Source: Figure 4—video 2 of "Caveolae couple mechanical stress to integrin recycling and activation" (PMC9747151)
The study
The authors use mouse embryonic fibroblasts (MEFs) with or without caveolin-1 (Cav1), a protein needed to form caveolae (small plasma membrane pits), to ask how caveolae and integrins, the receptors that bind extracellular matrix, interact when cells sense mechanical force.

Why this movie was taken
It is one of a pair comparing integrin behaviour at the cell surface in wild type and Cav1 knockout cells; by caption and file name this one is the knockout. A living MEF expresses beta1-integrin tagged with GFP (green). Imaging is TIRF microscopy (100x objective, 488 nm excitation, nominal depth about 100 nm), so only signal at or very near the membrane facing the coverslip is seen. Single panel. The methods give 300 ms per frame, but the file holds many repeated frames (about 489 distinct of 1465), so real time per file frame is uncertain. No clock or scale bar is visible in the two frames available. No drug or osmotic treatment is mentioned.

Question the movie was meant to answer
How does the beta1-integrin-GFP signal near the membrane behave over time in a cell without Cav1?

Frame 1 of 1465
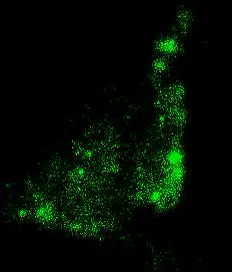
This Cav1-knockout fibroblast is holding its β1-integrin unevenly across the membrane that faces the coverslip. β1 pairs with an α subunit to bind matrix proteins such as fibronectin or collagen. From other work, talin and kindlin activate the pair and talin links it to actin, so clusters under load can grow into adhesions. Integrins also leave the surface by endocytosis and return on recycling vesicles, so the amount at the membrane reflects binding, diffusion and traffic together. Without Cav1 the cell cannot form caveolae, which elsewhere flatten to buffer membrane tension and contribute to uptake of some cargo. The movie asks how surface integrin behaves without them.

At this moment, β1-integrin-GFP is concentrated in a few rounded patches and a dense band along one curved margin and its narrow extension, with smaller clusters near the opposite tip. Between them the ventral membrane carries sparse, grainy signal, probably dispersed integrin, though noise adds to the grain. The dimmest areas may hold less integrin or sit beyond the evanescent field. The patches are rounder than the streaks typical of mature focal adhesions, so they could be compact adhesions, or integrin-loaded vesicles pressed close to the membrane. Whether they stay put, move or vanish will help separate these.

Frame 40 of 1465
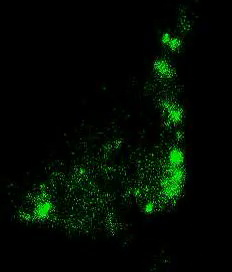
The cell is concentrating β1-integrin into fewer, denser patches along its margin and at the opposite tip, while one margin patch holds its place. The whole cell first dims by about a fifth within the first few distinct images, probably bleaching as illumination starts. The total then stays level while signal in the brightest patches roughly doubles and the interior dims slightly, so the later gathering is probably redistribution rather than a brightness rise.

The steady margin patch fits integrin anchored to matrix, though a docked compartment is not excluded. In the narrow extension, by contrast, diffuse signal condenses step by step into a compact cluster, the neighbouring patch enlarges, and the outermost one resolves into two lobes. The tip cluster also brightens as the small spot beyond it disperses.

At the lower end of the margin, one patch fades into the band before a compact spot emerges nearby, either new or the same one reshaped and moved. One of two small interior spots disappears and the other weakens, suggesting short-lived clusters or vesicles leaving the membrane zone.

Lateral capture, recycling delivery or closer contact with the glass could each brighten a patch. None of this can be assigned to Cav1 loss from this cell alone.

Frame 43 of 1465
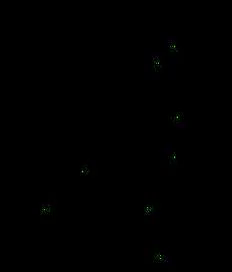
Β1-integrin almost certainly remains at the ventral membrane here, although nearly all of its GFP signal is missing for a single distinct image. Endocytosis or adhesion disassembly would remove clusters one by one, and photobleaching usually dims a cell gradually; a loss across the whole cell at once points to a dropped or processed image, or a lapse in excitation. Abrupt lifting of the whole membrane out of the evanescent field is much less likely. The paired wild-type movie contains similar blank images, so this is neither a response particular to this cell nor an effect of lacking Cav1.

What remains is a handful of point-like specks of nearly equal brightness. Most lie on earlier clusters in the extension, along the margin, at the opposite tip, at the compact lower spot and at the weakened interior spot. Yet the bright lower band has none, and one speck lies where almost no integrin was seen. Real clusters dimmed together should keep their sizes and relative brightness, so these specks could be spot-detection marks or residues of processing. They cannot rank integrin density or show whether a cluster has moved.

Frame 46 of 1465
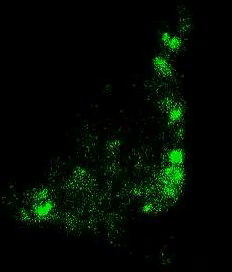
The β1-integrin clusters came through the blackout in place, so the cell did not clear and rebuild its surface integrin. Signal returns in the very next distinct image to the same layout: the two-lobed outer patch and elongated patch in the extension, the margin patches, the compact lower spot and the tip cluster. Endocytosis followed by recycling would be unlikely to restore so many separate sites at once. A missing or processed image, or a brief loss of excitation, therefore remains the best explanation, and whole-membrane lifting and reattachment becomes still less likely.

The dense lower band is also back, although it carried no speck, so its absence did not mean integrin had left. Inside the cell, the weakened spot is still there, standing out clearly above the dispersed integrin around it. It therefore behaves as a small persistent cluster or docked compartment rather than as part of the dispersed pool. Stability over so short a gap fits matrix-anchored clusters but would also fit docked compartments.

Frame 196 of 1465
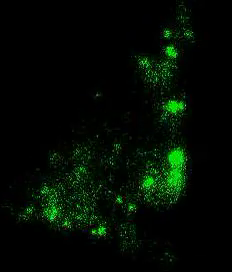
The knockout cell now shows two β1-integrin populations: margin clusters that hold, and smaller assemblies that turn over or move. The mid-margin patch and the top of the dense band persist, while the lower band condenses into a second dense patch. This favours matrix-anchored adhesions there, probably fed by lateral capture or recycling. In the extension, by contrast, the elongated patch travels tipward until it lies beside the outer pair, then fades within a few images; a travelling compartment or a moving membrane fold could do this. A diffuse wedge later gathers behind it, and the opposite tip cluster gradually disperses. With other clusters still bright, these are local losses rather than another signal drop.

The compact lower spot is lost as a patch brightens briefly farther inside the lower edge, while a cluster builds just inside the band. Along the lower edge, a round spot brightens, drifts steadily away from the tip, then weakens and becomes two-lobed, as a moving vesicle or sliding adhesion might.

The interior spot brightens again at nearly the same site before fading. Its fading could mean disassembly, internalization or separation from the glass.

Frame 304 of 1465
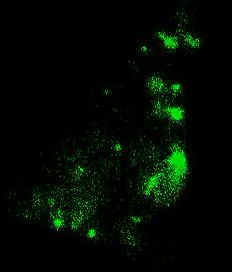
The cell is remodelling its margin clusters rather than holding them fixed, so my earlier contrast between stable margin and mobile assemblies was too sharp. The mid-margin β1-integrin patch sheds a small satellite that separates toward the extension, while the main patch shifts toward the dense band. The outer patch moves tipward and elongates, so these opposing movements cannot be simple sample drift. The diffuse wedge splits in two: the inner part moves toward the cell body and the outer part fades. Moving adhesions, membrane ruffling or large integrin compartments could all do this.

In the band, the lower dense patch merges with the upper and then disperses, while the cluster just inside it draws out into a streak, possibly an adhesion under tension.

The lower-edge spot continues away from the tip, dims, then reverses. Reversal fits transport of a compartment better than one-way sliding under traction, though replacement by a second spot remains possible. An interior spot sharpens, dims and returns at one site, suggesting changing contact or occupancy there.

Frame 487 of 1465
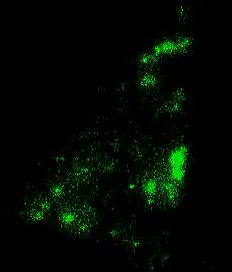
The fibroblast is dismantling its mid-margin β1-integrin cluster while the dense band nearby persists. The mid-margin patch stretches inward, breaks up and fades to a diffuse remnant, after its small satellite has already disappeared. The band stays bright, so this loss is local; adhesion disassembly, endocytosis or local lifting from the glass could each cause it. My early reading of that patch as stably anchored therefore held only for a time.

In the extension, diffuse integrin first gathers into a round patch that later dims. The two outer clusters join, compact, then late in the interval spread into an arc with a different tilt. Changes this fluid suggest shifting membrane contact or ruffling more than fixed adhesions.

Two lower-edge clusters drift tipward together, which weakens my case for independent transport of one vesicle and probably reflects moving edge membrane or cytoskeleton. One interior spot holds its site for most of the interval, as a matrix-bound cluster or docked compartment might, then disperses.

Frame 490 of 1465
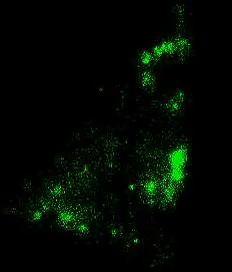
The knockout fibroblast does not visibly reorganise its β1-integrin over this interval, which is a single image step. The dense band, the cluster just inside it with its small neighbouring spot, the lower-edge clusters and the arc in the extension all keep their places. The mid-margin remnant also persists as a diffuse patch, so its loss is not reversing. The dismantling and arc spreading described earlier therefore unfold over many images.

Some sites look different: the arc appears more beaded, and small clusters near the tip and lower edge look more compact. The grain across the dispersed integrin is redrawn at the same time, so photon noise and compression could produce these differences without integrin being recruited or released. This weakens my earlier use of brief sharpening or lobing to tell vesicles from adhesions; sustained displacement and lasting loss are firmer evidence. Holding position this briefly fits both matrix-bound clusters and docked compartments.

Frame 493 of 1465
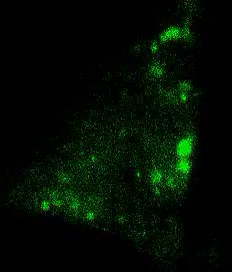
The movie crosses a join between recordings here, so the knockout fibroblast is not seen crawling. Its β1-integrin clusters keep almost the same spacing, while the dense band, the cluster inside it, the lower-edge spots and the extension all jump together by a similar amount in one image step. The paired wild-type movie also jumps and changes display at this same point in its file, which fits joined recordings and not a cell response. With the shift removed, the cluster pattern differs about as much as it normally does over five to eight images, so the hidden gap was probably short.

Dispersed β1-integrin now shows across most of the ventral membrane and outlines the cell. Simultaneous delivery everywhere is unlikely; the new recording's focus, illumination or display probably reveals integrin already present, so some earlier dark areas were not empty.

Beyond the shared jump, a large lower-edge cluster is weaker, the band's two patches separate more clearly, and a compact spot appears at the mid-margin remnant. That spot qualifies my remark that the loss was not reversing, though local reclustering cannot be separated from the changed imaging.

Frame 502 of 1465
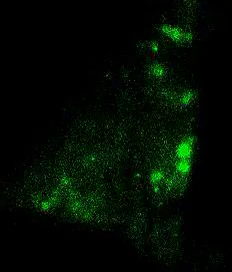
The knockout fibroblast keeps most of its β1-integrin clusters in place, while the arc in the extension swings to the opposite tilt. The arc flattens into a lobed bar before tipping over, and the small cluster beside it stays put, so this is local and stepwise. An adhesion fixed to matrix should not pivot like this within a few distinct images. More likely, a ruffling membrane fold is changing which integrin lies close to the glass, although uneven gain and loss along the arc could look similar.

At the mid-margin, the compact spot and the diffuse patch above it join into one slanted patch. This strengthens the case for local reclustering over the altered imaging alone, though the patch has not regained its earlier prominence. Along the lower edge, one compact spot blurs into diffuse signal while its tipward neighbour persists, perhaps through disassembly or slight lifting.

The dense band and interior spots hold position, so the jump was a single displacement, not the start of crawling.

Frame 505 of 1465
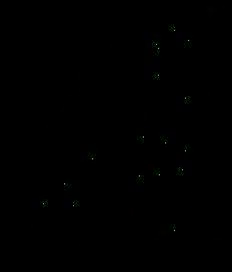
The fibroblast has almost certainly not lost its β1-integrin here, although the GFP signal across the whole ventral membrane disappears for one distinct image, as it did once before. The dense band, the arc in the extension and the dispersed integrin vanish together, which neither endocytosis nor adhesion disassembly would do. A dropped or processed image is the likeliest cause; membrane lifting is improbable. Similar blank images in the wild-type movie show that they do not depend on Cav1.

What remains is again a set of point-like specks of similar brightness. Many lie at or near cluster sites: both band patches, the cluster inside the band, the mid-margin patch, the extension clusters and several interior and lower-edge spots. A few fall where no distinct cluster was seen. Real clusters dimmed together should keep their relative brightness and shape, so spot-detection marks or residues of processing remain the best reading. Integrin turnover cannot be judged from this frame.

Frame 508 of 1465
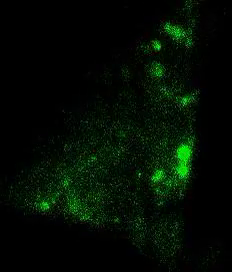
The knockout fibroblast kept its β1-integrin in place through this blackout, as it did through the first. Signal returns within about two file frames to the same layout: both lobes of the dense band, the cluster just inside it with its small neighbour, the slanted mid-margin patch, the extension clusters and the compact spot near the tip. Dispersed integrin across the ventral membrane also returns. Endocytosis and recycling could not plausibly rebuild all of this so quickly, so a dropped or processed image remains the best explanation.

Several of the faint specks match real clusters, but at least two fall where no distinct cluster reappears, and the dense band had looked no stronger than weak sites. That supports disregarding them as a measure of integrin.

The extension's outer cluster returns as a slanted bar, so its reorientation outlasted the gap. The reclustered mid-margin patch likewise persists. Neither shows further clear remodelling, and so brief a hold cannot separate adhesions from docked compartments.

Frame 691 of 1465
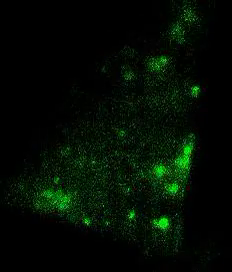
The knockout fibroblast builds a new β1-integrin cluster in its lower corner in two abrupt steps, where the membrane had carried only dispersed signal. A compact spot appears within about three images, shifts slightly and then weakens. A second spot lights up beside it, toward the margin, within another three or four images, outshines it and joins it as one of the brightest patches. Because this membrane was already visible and other clusters dim meanwhile, local enrichment explains the gain better than the corner settling onto the glass. Such sudden steps probably fit a compartment arriving, or a small membrane fold touching down, better than slow lateral capture.

In the dense band, the lower patch fades and then condenses again slightly inside the margin, while the main patch draws out toward a newly formed patch above it. The mid-margin patch regains its prominence, then shrinks and shifts toward the extension.

The extension's arc repeatedly changes shape, tilts back and fades, again suggesting a moving membrane fold. Compact clusters near the tip give way to a broad, diffuse patch. One interior spot holds its site throughout, so turnover is local rather than cell-wide.

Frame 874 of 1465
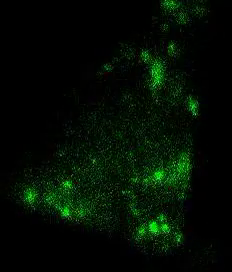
The knockout fibroblast breaks up the bright β1-integrin cluster in its lower corner after holding it for most of the interval. The cluster enlarges, becomes ragged, then within about four or five images gives way to several smaller spots spread around the same area, the brightest displaced inward. Splitting of an adhesion, a large compartment or a membrane fold could do this, and some spots may be newly formed; signal remains nearby, so integrin is at least partly redistributed rather than simply lost.

The dense band, long the most persistent assembly, loses its compact patches and becomes a diffuse wedge, though its lower patch first fades, brightens again at the same site for several images and then disappears. The cluster just inside the band dims and recovers at its site, as an anchored adhesion exchanging integrin might. Between that cluster and the lower edge, weak spots gather into a curved chain beside a dim area, perhaps the rim of poorly contacting membrane.

Near the tip, the broad patch condenses and then shrinks while a separate cluster strengthens farther tipward. In the extension, integrin gathers into an elongated bar. The interior spot I called stationary has now faded.

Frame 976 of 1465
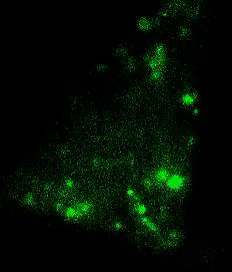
The knockout fibroblast reassembles β1-integrin into compact clusters while its lower corner reorganises from a patch into a line. In the dense band, the diffuse wedge condenses early, shifts inward beside the persistent inner cluster, then brightens gradually into the strongest patch. So the band's dispersal was temporary; lateral capture of nearby integrin or recycling could feed its recovery.

In the corner, the main spot slides inward by more than its own width toward the weak chain, leaving small spots behind, then disperses there. Elongated patches soon brighten along the chain, one behind another, then partly dim and narrow. Their shared axis suggests adhesions along an actin bundle, but the sliding spot, the abrupt rise and the rapid dimming fit a membrane ridge changing contact at least as well, as I suggested for the chain's rim.

The mid-margin patch rounds up, shifts inward and leaves a small satellite. The far-tip cluster fades as lower-edge clusters dim and then strengthen, while a round patch forms beside the extension's bar. Assembly and loss remain local.

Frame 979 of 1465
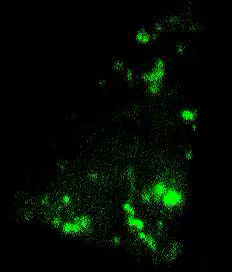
The movie crosses a second join here, so the knockout fibroblast was displaced rather than crawling: the band, the extension's clusters, the mid-margin patch, the chain and the lower-edge clusters jump together by nearly the same amount in one image step. The wild-type movie also jumps and changes display at this point in its file, as it did at the earlier join. With the shift removed, the pattern differs about as much as it usually does over three images, so the hidden gap is probably brief.

The chain changes beyond that shift. Its middle β1-integrin patch widens and joins its neighbour, and a faint streak continues its line inward. A lengthening membrane ridge, or adhesions filling in along an actin bundle, could do this, though the gap prevents me from giving it a speed.

Clusters look stronger while dispersed integrin dims, which probably reflects the new recording's focus or display rather than capture into clusters. The far-tip cluster and small lower-edge spot nevertheless weaken against this trend, suggesting local loss or lifting.

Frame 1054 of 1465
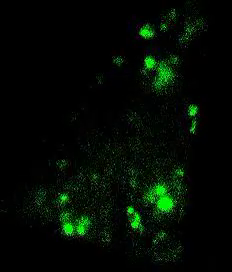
The knockout fibroblast dismantles its β1-integrin chain from the outer end while the innermost spot holds its site. The outermost segment swings nearly crosswise, tilts back into line, then disappears quickly, leaving only weak spots. The faint inward streak dims to about half and then recovers, so the inner end of this line outlasts the outer one. Pivoting before loss suggests a moving membrane ridge losing contact with the glass, whereas the fixed inner spot could be an adhesion or docked compartment. The chain therefore may not be one structure, which weakens my idea of adhesions along a single actin bundle.

In the extension, the bar broadens and becomes more diffuse as a compact spot emerges late on its inner flank and brightens. Integrin may be redistributing locally, though recycling could also supply the spot.

The mid-margin satellite lengthens into a streak, briefly joining its parent patch. The band's brightest patch shifts slightly inward beside its steady neighbour, and the diffuse lower-edge cluster condenses into two patches. Remodelling remains local.

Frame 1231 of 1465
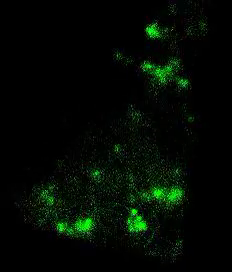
The knockout fibroblast keeps rebuilding its β1-integrin chain around the fixed innermost spot. The rest broadens, narrows into three beads, then collapses into a large patch and ends ragged and displaced toward the margin. The faint inward streak brightens early in the interval and then fades to about a third by mid-interval, so the dismantling I described was not final. Shifting contact of a membrane ridge beside an anchored or docked spot still fits best.

The mid-margin pair thins into dots and vanishes by mid-interval, leaving only a weak spot late. The bright cell body argues for local disassembly, uptake or lifting. In the band, the strongest patch dims and shifts marginward while its inner neighbour stays near its site, so the two move independently.

In the extension, the flanking spot stretches and dims, then that flank brightens and joins the bar as a new outer spot forms. Meanwhile two small interior spots sharpen and hold position, as matrix-bound clusters or docked compartments would.

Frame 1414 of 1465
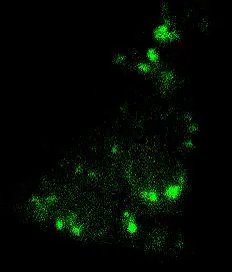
The knockout fibroblast breaks up the β1-integrin bar in its extension while assembling clusters on either side. The bar's inner flank thickens, then divides into two compact spots that move apart. The bar fades to diffuse signal and partly regathers, and its outer spot shifts toward the cell body and back, stretches and disappears. Farther out, one patch splits into lobes that rejoin into a larger cluster. Neighbouring gain and loss could be lateral redistribution, traffic or a folding membrane.

Beside the fixed chain spot, the ragged patch opens into a ring, narrows into beads and ends compact. The rim of a ruffle or large compartment could look like this. The inner spot then weakens and shifts slightly, so "fixed" was only temporary.

In the band, the marginal patch dims, then recovers as its inner neighbour spreads inward. The bright lower-edge patch disperses early, leaving two smaller spots, while weak spots repopulate the mid-margin. One interior spot fades and returns near its site, suggesting changing contact or occupancy. Early on, a faint thin line links that spot to the inner side of the band; a membrane fold, a tubule or integrin along a cytoskeletal track could each look like this.

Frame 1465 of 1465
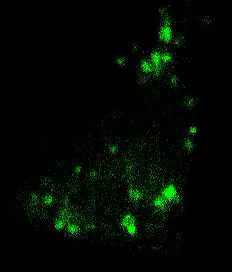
The knockout fibroblast splits the long-steady β1-integrin cluster inside its band. The inner shoulder draws away toward the faint line that runs to an interior spot. That line strengthens about twofold as the shoulder meets its lower end, then dims while the shoulder settles as a looser patch. The main spot moves stepwise toward the margin until it touches the bright marginal patch. My reading of this cluster as an anchored adhesion therefore held only for a time; a sliding adhesion, a moving compartment or a shifting membrane fold could each explain the move.

The chain's compact patch fills in toward its small inner neighbour, forming one elongated body, then loosens into two joined lobes. In the extension, the two spots that had moved apart rejoin and gain a third lobe as the diffuse patch nearby fades, perhaps by lateral redistribution. A mid-margin spot sharpens while another emerges nearer the extension.

Interior spots and the lower-edge pair largely hold position, so remodelling stays local to the end. This cell alone cannot say whether Cav1 loss causes it.

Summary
Β1-integrin binds matrix, links to actin through talin, and cycles through endosomes, so a cluster at the ventral membrane can reflect adhesion, traffic or contact with the glass. This Cav1-knockout fibroblast keeps its overall shape while remodelling those clusters locally. From frames 1 to 304, integrin condenses along the margin and shifts within the extension; by 487 the mid-margin patch has dispersed. A lower-corner cluster appears in two abrupt steps by 691 and breaks up by 874. The dense band disperses by 874, then recondenses by 976. A chain near the lower edge brightens by 976, is largely lost by 1054 and rebuilds by 1231. The extension's bar divides by 1414, and its spots rejoin by 1465. Blackouts at 43 and 505 each last one distinct image and are imaging or editing effects. The jumps at 493 and 979 are almost certainly joins between three recordings. If each distinct image took 300 ms, the file holds about two and a half minutes, plus hidden gaps that were probably short.

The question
Β1-integrin near the membrane of this knockout cell forms bright clusters over dispersed signal, and few clusters stay unchanged: they move, split, merge, fade and re-form, mostly independently of their neighbours. Frames 304, 487, 691, 874, 976 and 1465 show this best. Measured against its wild-type pair, this cell changes faster. Ten images later (about 3 s), 54–58% of its bright clusters still have a cluster at nearly the same place, against 86–95% in the wild-type cell; after thirty images the figures are 22–35% and 77–87%. Adjacent images agree equally well in both (94–98%), so noise does not explain the difference. This is one cell of each genotype, without a scale bar and with different cluster sizes and shapes, so it suggests but cannot establish an effect of Cav1. The movie does not establish endocytosis, recycling rates or adhesion turnover, because membrane lifting gives similar changes.

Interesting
1. The extension's arc reverses its tilt (493–502), and the chain's outer segment pivots before vanishing (979–1054). Integrin may ride on moving membrane folds, which could also explain the faster change than in wild type. Moderate confidence for folds, low for the link to Cav1. Image a membrane marker alongside β1-integrin, with interference reflection to measure contact with the glass, in many cells of both genotypes.

2. Some interior spots hold position, fade and return near the same site (notably 1231–1414), and a thin line intermittently links one of them to the band (about 1285–1309 and 1426–1450). Certain sites may be reused as docking points, endocytic platforms or small adhesions, joined by a tubule, fold or cytoskeletal track. Low confidence in the mechanism. Co-image paxillin, clathrin, Rab11 and actin, and use a pH-sensitive tag on integrin's outer domain, which has shown β1 delivery near focal adhesions in fibroblasts [PMC5603536].

3. The lower-corner cluster gains its two spots within a few images each (562–571 and 643–652), then scatters in about five (853–865). Arrival of a compartment or a fold touching down may fit better than slow capture. Low to moderate confidence. In MEFs, reducing caveolin blocked triggered loss of GFP-β1 from the TIRF plane [PMC3202633], so uptake should be tested directly. Photoactivate integrin in one cluster and follow where it goes, with and without dynamin inhibition, in both genotypes.

